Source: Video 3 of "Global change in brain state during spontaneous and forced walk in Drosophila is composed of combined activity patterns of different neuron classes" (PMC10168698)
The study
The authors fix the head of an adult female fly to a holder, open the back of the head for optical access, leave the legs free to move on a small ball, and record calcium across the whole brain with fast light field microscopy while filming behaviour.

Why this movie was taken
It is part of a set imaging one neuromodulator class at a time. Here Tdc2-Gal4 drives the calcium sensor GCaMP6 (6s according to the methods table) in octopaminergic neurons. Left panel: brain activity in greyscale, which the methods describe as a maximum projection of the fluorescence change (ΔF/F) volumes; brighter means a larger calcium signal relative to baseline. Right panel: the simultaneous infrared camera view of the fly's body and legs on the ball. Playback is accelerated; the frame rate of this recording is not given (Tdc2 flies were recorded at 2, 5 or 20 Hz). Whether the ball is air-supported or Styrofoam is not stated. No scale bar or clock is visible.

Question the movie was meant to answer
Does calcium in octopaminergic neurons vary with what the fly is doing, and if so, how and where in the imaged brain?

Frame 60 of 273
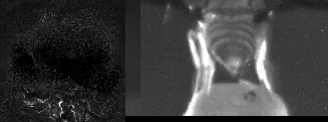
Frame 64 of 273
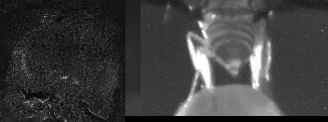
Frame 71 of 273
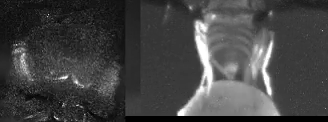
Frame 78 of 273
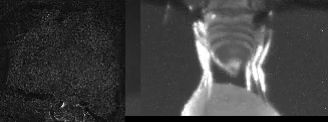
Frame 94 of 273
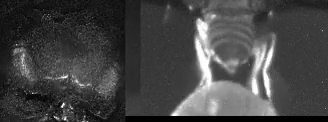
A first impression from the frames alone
Octopaminergic calcium falls below baseline at rest, in many of the arbours that rise during walking. Seen: after stops near 29 and 101 the signal passes even grain and goes nearly black by about 47 and 117, then starts refilling within a frame or two of stepping at 59. The lateral patch dark at 86 is among the brightest regions at 94. In a maximum projection, the whole depth must have dropped. Inference: the cells fire tonically, and rest withdraws this tone, so octopamine may be graded in both directions. Baseline choice and slow defocus remain alternatives.

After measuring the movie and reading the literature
Dark resting brain mostly reflects baseline choice
In one fly, octopamine-cell calcium goes dark when walking stops, but "zero" in this movie is an average that includes walking, and the paper's own walking trace, put through the same calculation, shows similar resting dips, so the darkness does not show that the cells fire tonically.

When this fly stops walking, the octopaminergic signal does what the reader described. In the lateral patches and the central zone, brightness falls through the background grain almost to black in two of three rests, and refills with the first steps. Tissue-free areas stay flat, and 98% of the 2,923 dark pixels are ones that brighten in walking. The observation stands, for one fly.

The inference of tonic firing does not. The tests that would decide it, raw fluorescence with a fixed baseline, a red control and electrical recording, cannot be run from this movie. What can be checked is how black arises. The Methods define the baseline as the signal averaged over 4000 time points, walking included. Against such a mean, whatever rises in walking must be negative in rest, and the clipped display turns it black. No tone is needed.

Figure 3D very probably shows this recording: the movie's central signal matches the antennal lobe trace at r 0.95 without time shift. Beneath it lies the walk regressor, passed through the same procedure. It contains no fluorescence, yet its floors in successive rest windows (0, 0.16, 0.24, 0.28 of its range) resemble those of calcium (0, 0.15, 0.25, 0.32). A simulated moving mean of about 49 s reproduces this roughly, a constant mean does not. The longest rest is also the least dark, unlike a progressive withdrawal of tone.

Several results cut against a complete account. The stated 4000 points at 5 Hz would span 800 s, not 49 s. Only half of the dark pixels brighten from early to late in the long rest, and the left patch declines there. The central signal follows the regressor only moderately (rho 0.77). A small rise without walking near 46-54 s shows that rest is not a fixed floor.

Of four other movies opened, two are testable. Dopaminergic neurons (Video 2) dip below grain in short rests and return to it in a long one, though hardly ever to black. Serotonergic neurons (Video 4) stay above grain in the two rests measured. Videos 1 and 7 lack a usable grain reference; I withdraw them as repeats.

Defocus is unlikely as the main cause, since moving oesophageal edges change at other times, but there is no red control.

Seen: the darkening, its map and the matching floors. Inferred: the moving baseline. Untested: absolute resting calcium and firing. The nearest paper opened is the source itself, which plots these dips without comment; nothing biological is left as new. I put baseline choice, on top of ordinary walk-locked decay, at about 88%.

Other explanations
(a) Tonic firing withdrawn at rest as the main cause (0.06). For: resting calcium is not constant; a small rise without walking appears near 46-54 s in Fig 3D and near f210-250 in the movie; the matched floors do not rule out tone. Against: the fluorescence-free regressor shows similar floors, and the longest rest is the least dark. (b) Slow defocus or displacement (0.04). For: oesophageal edges do move, and edge brightness correlates weakly with the central signal (r 0.38). Against: the dark zone follows the walk-bright map; edge brightness rises at f43-52 after darkening began, falls in rest 2 and peaks near f228 with little darkness. No red control. (c) Bleaching (0.01): signal reverses within frames at stepping and rest levels rise, not fall, between rests 1 and 3. (d) Display rescaling per frame (under 0.01): outside grain is flat. The reader's argument that the whole depth must have dropped is weak, since axial spread is 6-35 µm for the 20x objective in the group's 2019 microscope.

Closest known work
Nearest: PMC10168698, opened: very probably the same recording in Fig 3D, walk-locked increase reported; only the explicit reading of the sub-baseline rest is left as new, and that reading is mainly baseline. PMC6395010, opened in passages: same group and method; walk versus rest across the brain and in dopamine neurons; subtracts a 15-30 s box average for background and bleaching, a related moving baseline; no octopamine result in the passages read. PMC6108493, opened in passages: calcium oscillations in stick-insect octopaminergic DUM neurons during pharmacologically evoked motor rhythms; other animal, no resting-tone claim. Abstract only: PMC5437719, cockroach octopaminergic DUM neurons fire spontaneously, so tone is plausible; PMC11725921, octopaminergic motor neurons in hungry fly larvae burst with locomotion; PMC13122709, octopamine neurons in sleep and arousal.

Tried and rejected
Claim dropped on checking: Videos 1 and 7 as repeats. In Video 7 the corners are black throughout (grey 4) and the resting centre is brighter than them (14-17), so nothing there is below grain; in Video 1 the display is heavily clipped and the corner sampled is unsuitable. Video 2 goes below grain but its dark fraction is essentially 0 on average, so it repeats in kind, not degree. In Video 4 centre and the left lateral region stay above grain in the two rests measured; brief dips below it occur, not tied to rest here. Exponential fits to decay: usable for stop 1 (about 0.95-1.35 s) and stop 3 (1.75-2.5 s), unstable for stop 2, not used. A first simulation misassigned bouts; for the second I set bouts partly by hand. Fig 3D was digitised by eye. The left patch begins recovering slightly before the step near f132 (dark fraction 0.63 at f124, 0.47 at f129-130): one event, one side, not pursued.

